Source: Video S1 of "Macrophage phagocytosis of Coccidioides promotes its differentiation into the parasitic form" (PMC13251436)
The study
The authors use live imaging in a Biosafety Level 3 facility, together with RNA-seq, to test whether and how mouse bone marrow-derived macrophages affect the development of arthroconidia, the spores of the fungus Coccidioides. The genus is known to grow as hyphae in the environment and as large round spherules in a mammalian host.

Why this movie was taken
It is the condition without macrophages, for comparison with a co-culture movie. Arthroconidia, most likely wild-type C. posadasii strain Silveira (not stated for this file), are kept alone in macrophage medium at 37°C and 5% CO2. Single panel, unstained, no fluorescent marker; transmitted light through a 40× phase contrast objective (the paper calls the images brightfield). Images were taken about once an hour; 66 frames. The printed clock runs from 2024-09-13 17:19 to 2024-09-16 11:54, about 66.6 h. Frames are labelled horizontally flipped. Scale bar 10 µm.

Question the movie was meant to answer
What do arthroconidia develop into under tissue culture conditions without macrophages, and when?

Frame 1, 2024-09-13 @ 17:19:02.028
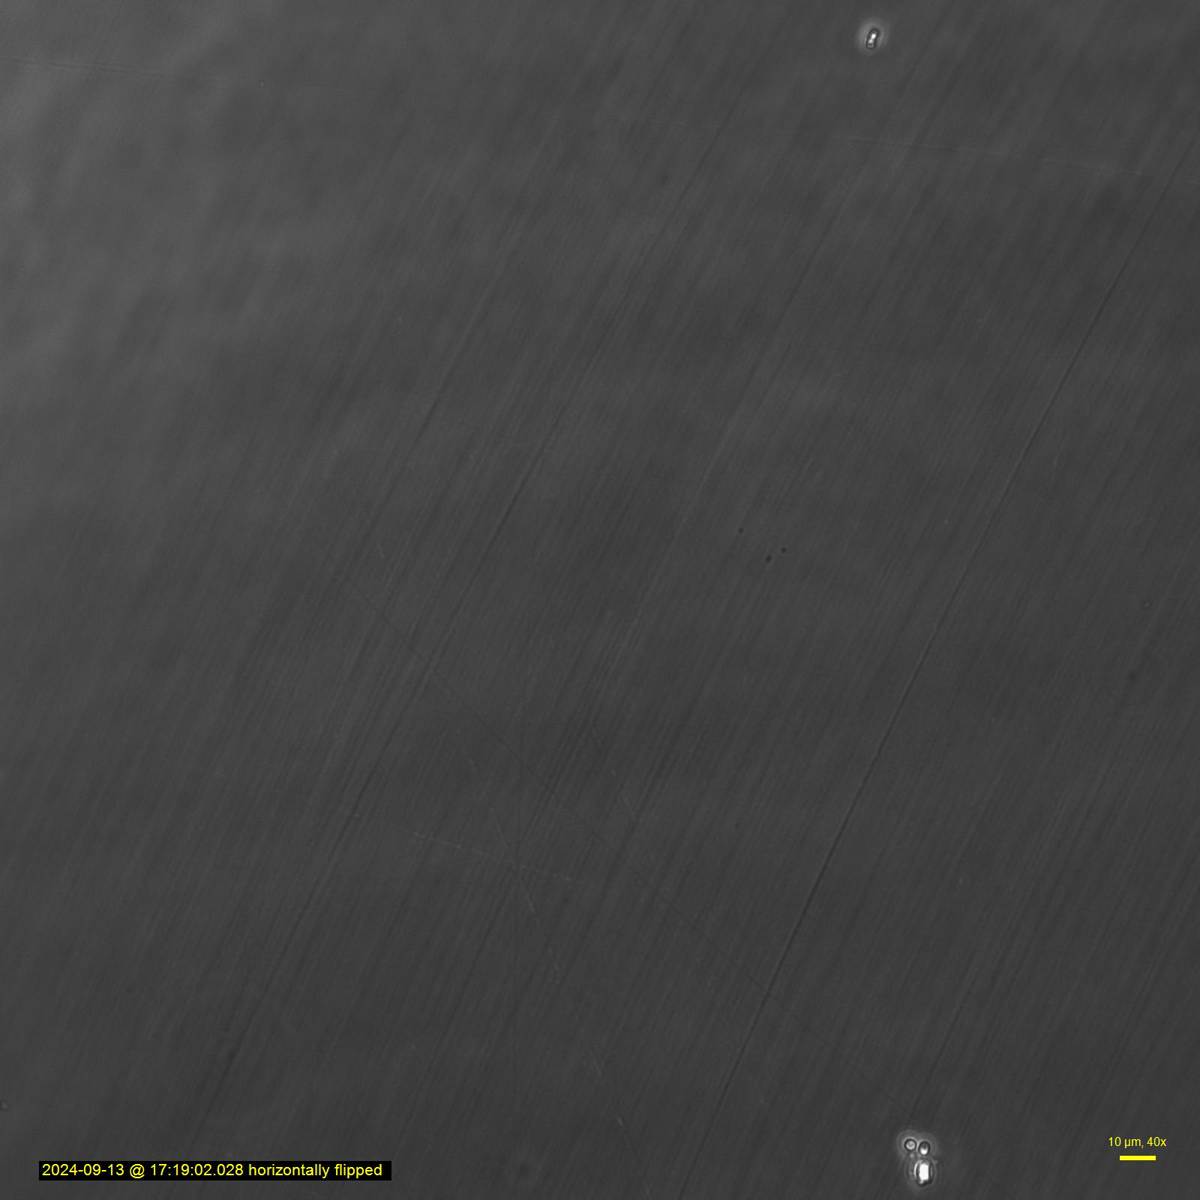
Arthroconidia are the dispersal cells of Coccidioides: short, thick-walled segments of a hypha that break free and rest at low metabolic activity, carrying enough reserves to restart growth. From other work, each can follow two programmes. In soil or ordinary culture it germinates, pushing out a polarised tube that extends at its tip, lays down septa and branches into mycelium. In a mammalian host it abandons polarity, rounds up, swells evenly while its nuclei divide, and becomes a spherule that later cleaves into endospores. Body temperature, raised CO2 and contact with host cells are all thought to influence the choice. Here the spores have the warmth, CO2 and rich macrophage medium but no macrophages, so the movie tests what those conditions alone permit.

At this first time point the few spores present look ungerminated. One lone, slightly elongated cell and a small cluster of about three are each only a few micrometres across, compact and strongly refractile, which fits dense, walled conidia, and none carries a germ tube. The rounder outlines in the cluster could be spores seen end-on or already slightly rounded; one frame cannot say. The long parallel lines are probably scratches in the dish, not hyphae.

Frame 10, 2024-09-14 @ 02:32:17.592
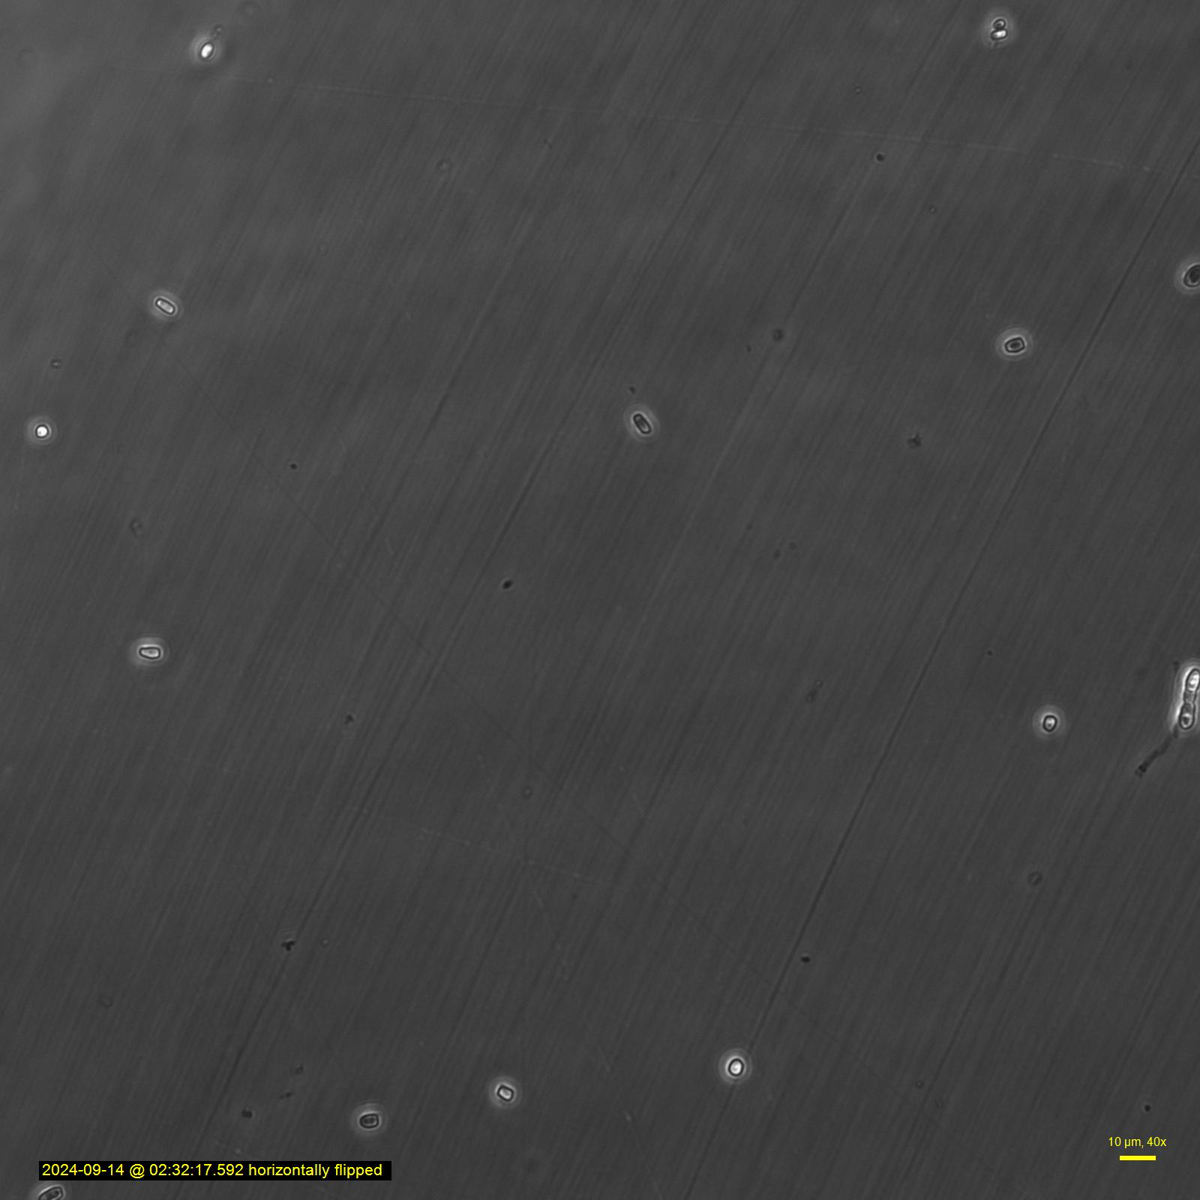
About nine hours in, the arthroconidia still show no clear commitment to either programme. Most remain compact barrels or ovals roughly 4 to 6 µm long, with no convincing germ tube and no spherule-like swelling. They are probably in a lag phase, taking up water, restarting metabolism and loosening the wall, none of which this contrast can reveal.

The higher spore number is not proliferation: loose spores drift into and through the field while the surface scratches stay fixed, which supports the earlier reading of those lines. One round spore at the field's edge has stayed put since about two hours and serves as a trackable individual; it shows no obvious enlargement.

A short chain of conidia trailing thin, dark, branched filaments drifted in. The filaments do not clearly lengthen over two hours, so they are probably empty parental hyphal wall rather than new growth. The spore with a faint tail near the opposite edge is ambiguous.

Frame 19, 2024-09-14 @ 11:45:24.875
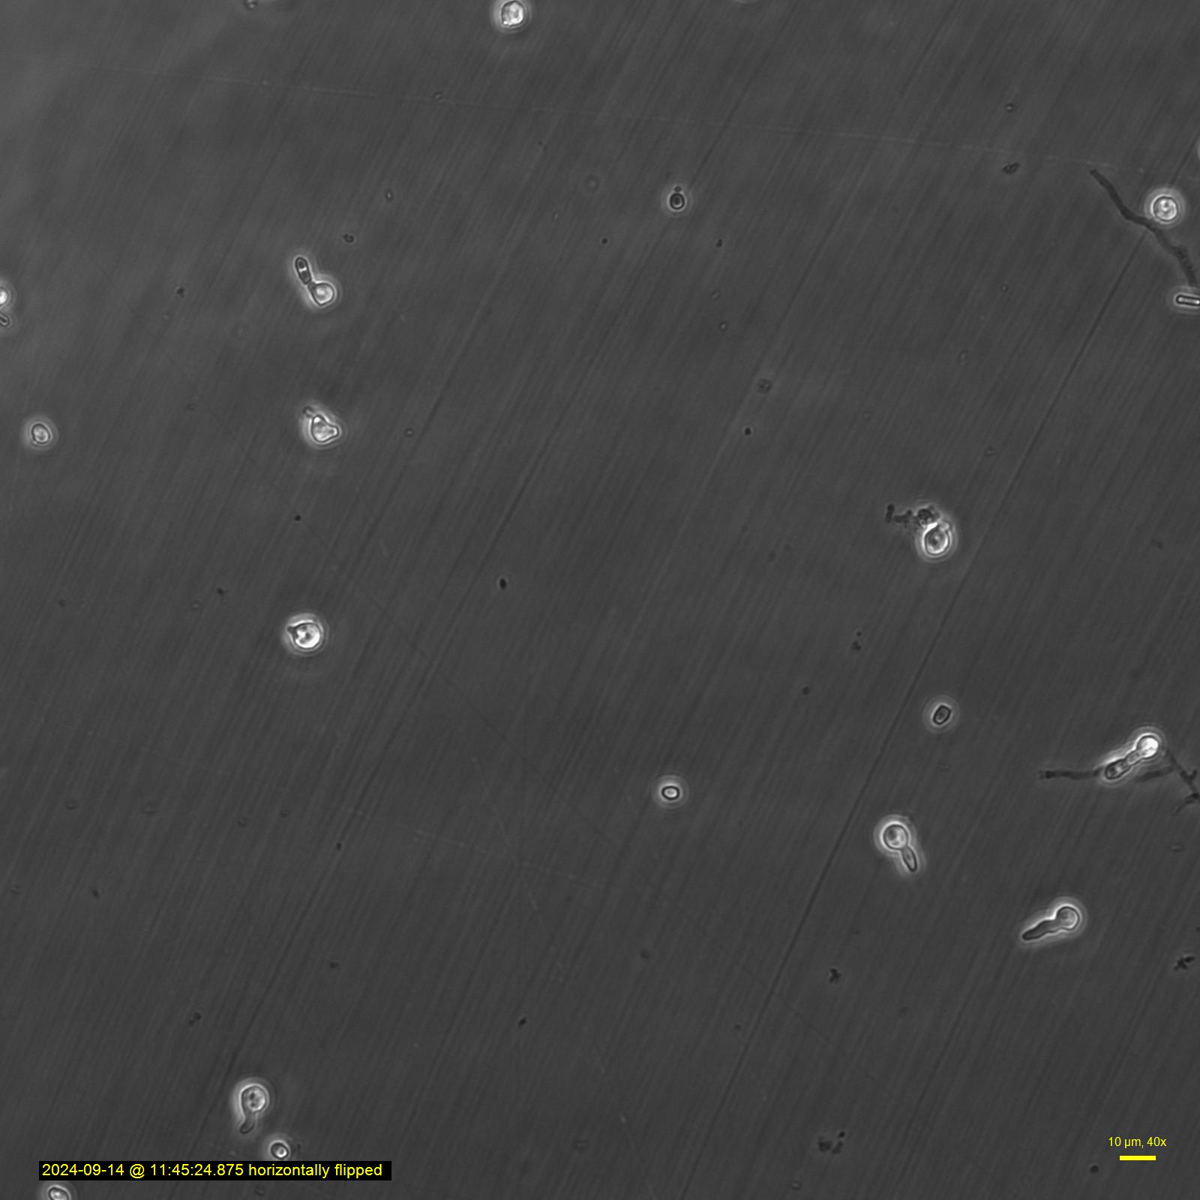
The lag phase has ended: many arthroconidia have swollen, and several now carry short outgrowths, so growth is leaning toward the hyphal programme. Rounded cells about 5 to 6 µm across appear by roughly 14 to 15 hours and reach about 7 to 8 µm by 16 to 18. The first blunt knob protrudes from such a cell by about 16.5 hours, and tapering processes up to about 10 µm long follow by 18 hours. The order suggests isotropic swelling, then polarised growth. The spore that never drifted is still compact at 16 hours, but broader and less refractile by 18, without a tube.

Water uptake and wall loosening probably drive the swelling; in other filamentous fungi, Cdc42-type polarity machinery then focuses secretion and wall synthesis at one site. Swelling also begins spherule formation, so round cells alone remain uncommitted.

Some spindle-shaped appendages with narrow necks could be attached, unswollen conidia. Other spores remain compact barrels, so germination is asynchronous. The dark filaments stay thin and inert while a cell in their chain rounds up, supporting empty parental wall.

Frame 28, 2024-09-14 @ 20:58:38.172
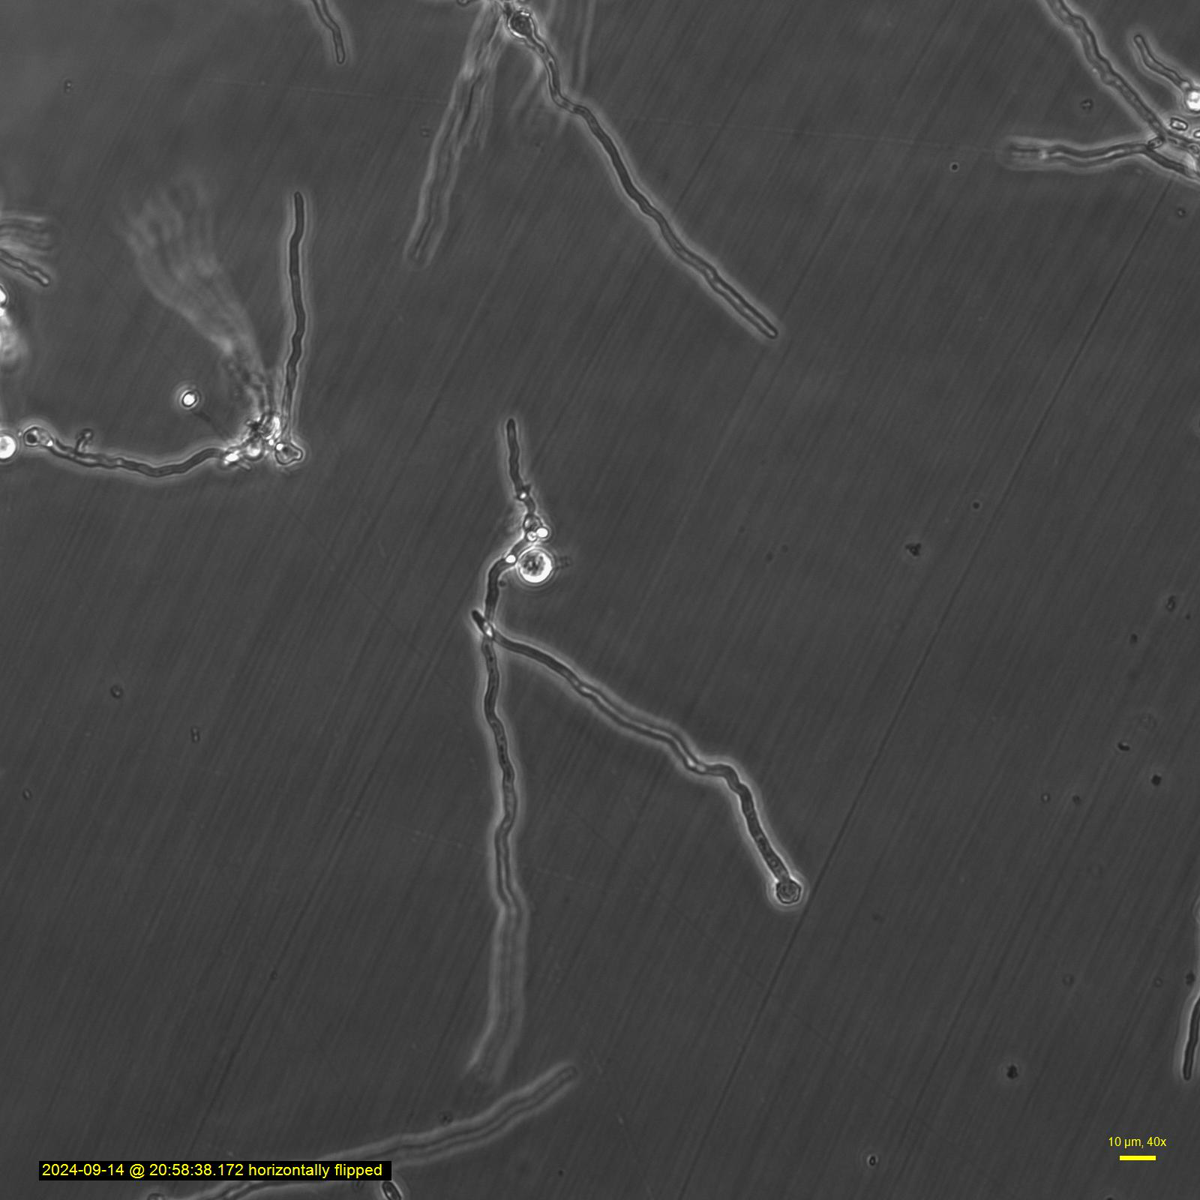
The arthroconidia have committed to polarised, hyphal growth. The spore that never drifted settles the order: it swelled, became pear-shaped, and showed a short germ tube by about 22.5 hours. The tube first extended at about 8 µm per hour, then doubled its pace and reached a neighbouring cluster of germlings roughly 60 µm away by 27.7 hours. A small side projection, which did not itself lengthen, kept its distance from the spore while the end advanced, so the older wall is not stretching and growth is confined to the tip. There, vesicle delivery, wall synthesis and turgor probably drive extension, as in other filamentous fungi. An earlier germling near the field's edge accelerated from about 20 to over 30 µm per hour, perhaps because a longer tube feeds its tip with more cytoplasm.

The central fork is not a branch: two drifting germlings cross, and nothing shows fusion. The blurred fan is probably filaments rising out of focus. One round cell drifted in with a clump of germlings at about 21.5 hours. It has since swollen from about 7 to 9.5 µm without a clear tube of its own, and appears undivided as far as this contrast shows. Warmth, CO2 and medium alone therefore permit hyphae.

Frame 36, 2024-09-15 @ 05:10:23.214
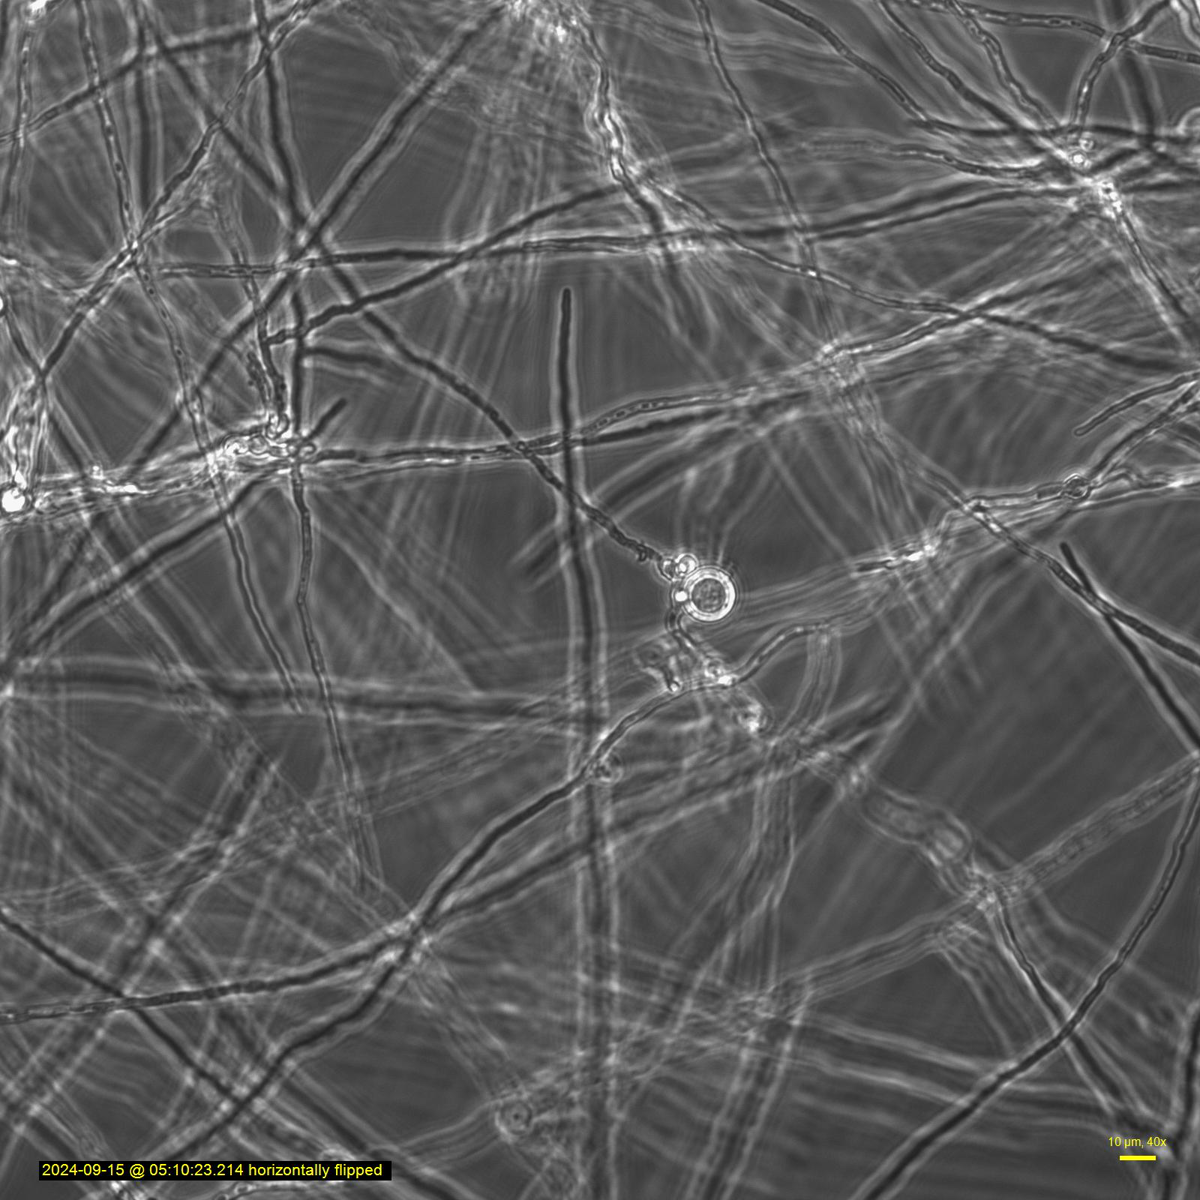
The germlings have become a mycelium: established tips extend fast, lateral branches add new tips, and hyphae now overlap at many depths. One germling that grew from a round spore held its crossing point while its tip sped up to roughly 55 to 60 µm per hour, probably because a longer stretch of cytoplasm supplies it. Older, previously unbranched hyphae began branching from about 30 to 33 hours. Small, often refractile buds appeared on their flanks, and side tubes grew from the same places within one or two hours; these are probably sites where polarity machinery restarts wall synthesis. Young branches started slowly, one at about 8 and then 16 µm per hour, and accelerated as they lengthened.

The round cell beside the hypha enlarged from about 10 to 14 µm and had nearly stopped by about 34 hours. It gained a granular core inside a distinct rim and resembles an early spherule. However, a blurred tube appeared at its edge at about 31 hours and rose out of focus. That could be the cell's own germ tube or one from the small cells against it; no internal division is resolvable. Without macrophages, hyphae clearly dominate, although isotropic swelling is not wholly excluded.

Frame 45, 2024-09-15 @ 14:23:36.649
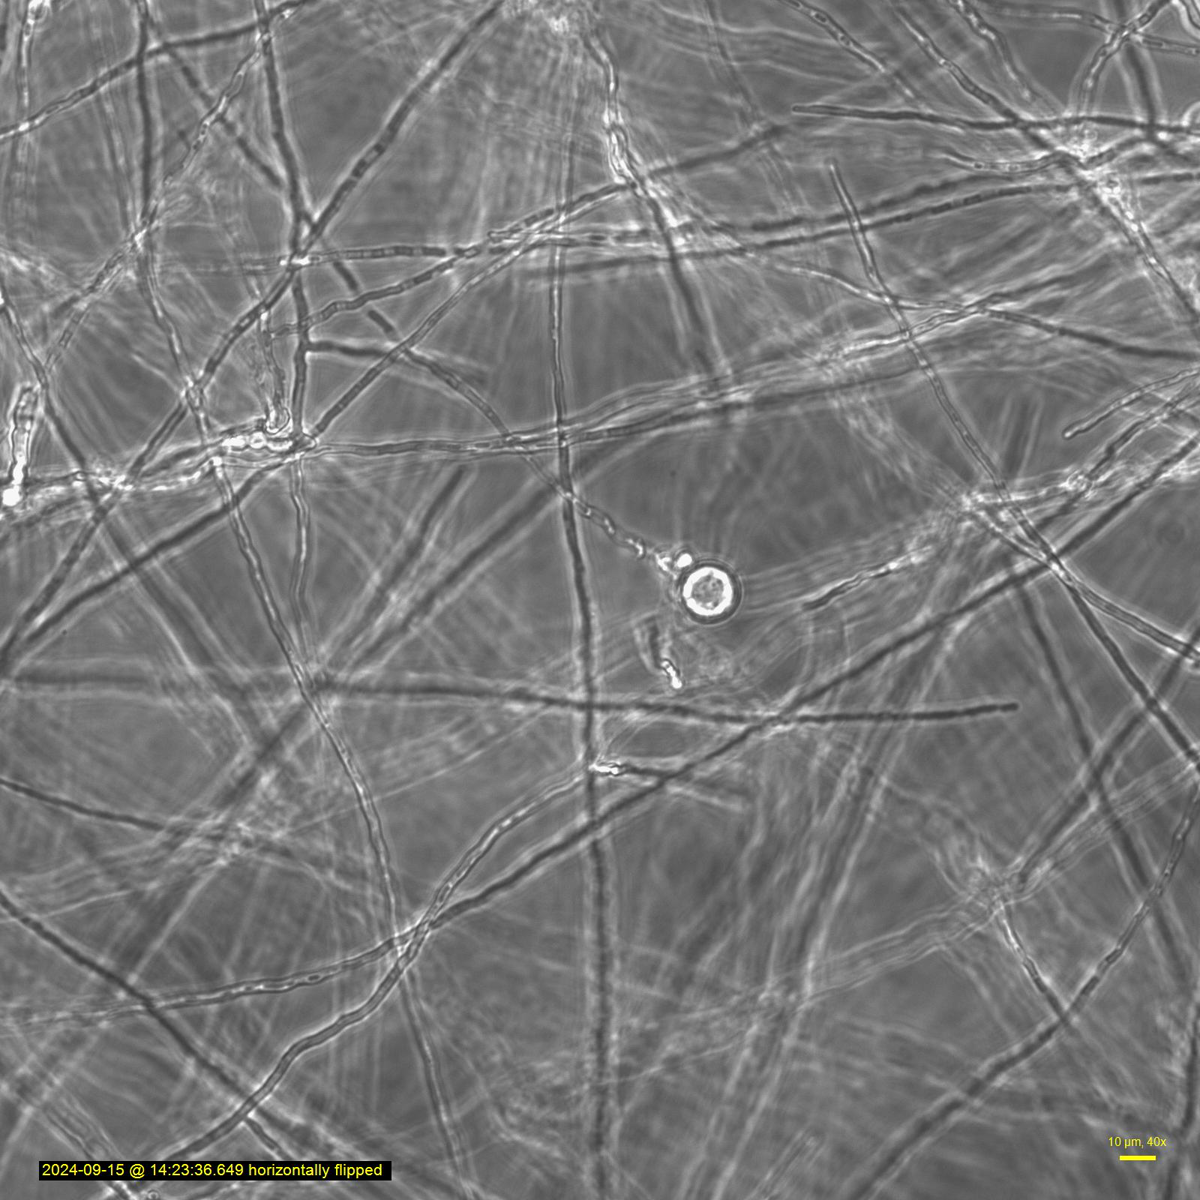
The mycelium has passed from rapid expansion to near standstill, in a slowdown spread over about three hours. One hypha added nearly 80 µm in the first hour after the previous note, about 35 µm in the next, then only about 6 µm in each of the following two, and did not lengthen after about 40 hours. The long hypha below the round cell added about 35 µm between 37 and 38 hours, then stayed put. A few others still advanced by 25 to 30 µm between 39 and 40 hours. From about 41 hours the tips I can follow in focus hardly move. Such a broad halt, staggered from tip to tip, is probably a response to depleted nutrients or oxygen, or to accumulated waste or a changed pH, though tips outside this plane could still be growing.

The hypha beside the round cell looks pale and beaded at some focal depths but largely dark at 41 hours, so this is not good evidence that it is losing cytoplasm. Short dark and pale segments along a hypha in the upper bundle probably mark vacuoles or septate compartments. They are not new arthroconidia, because nothing thickens or separates.

The round cell remains near 14 µm, having stopped enlarging before the tips did. Its rim looks thick and bright, but no internal divisions are resolvable, so nothing shows that it is maturing into a spherule.

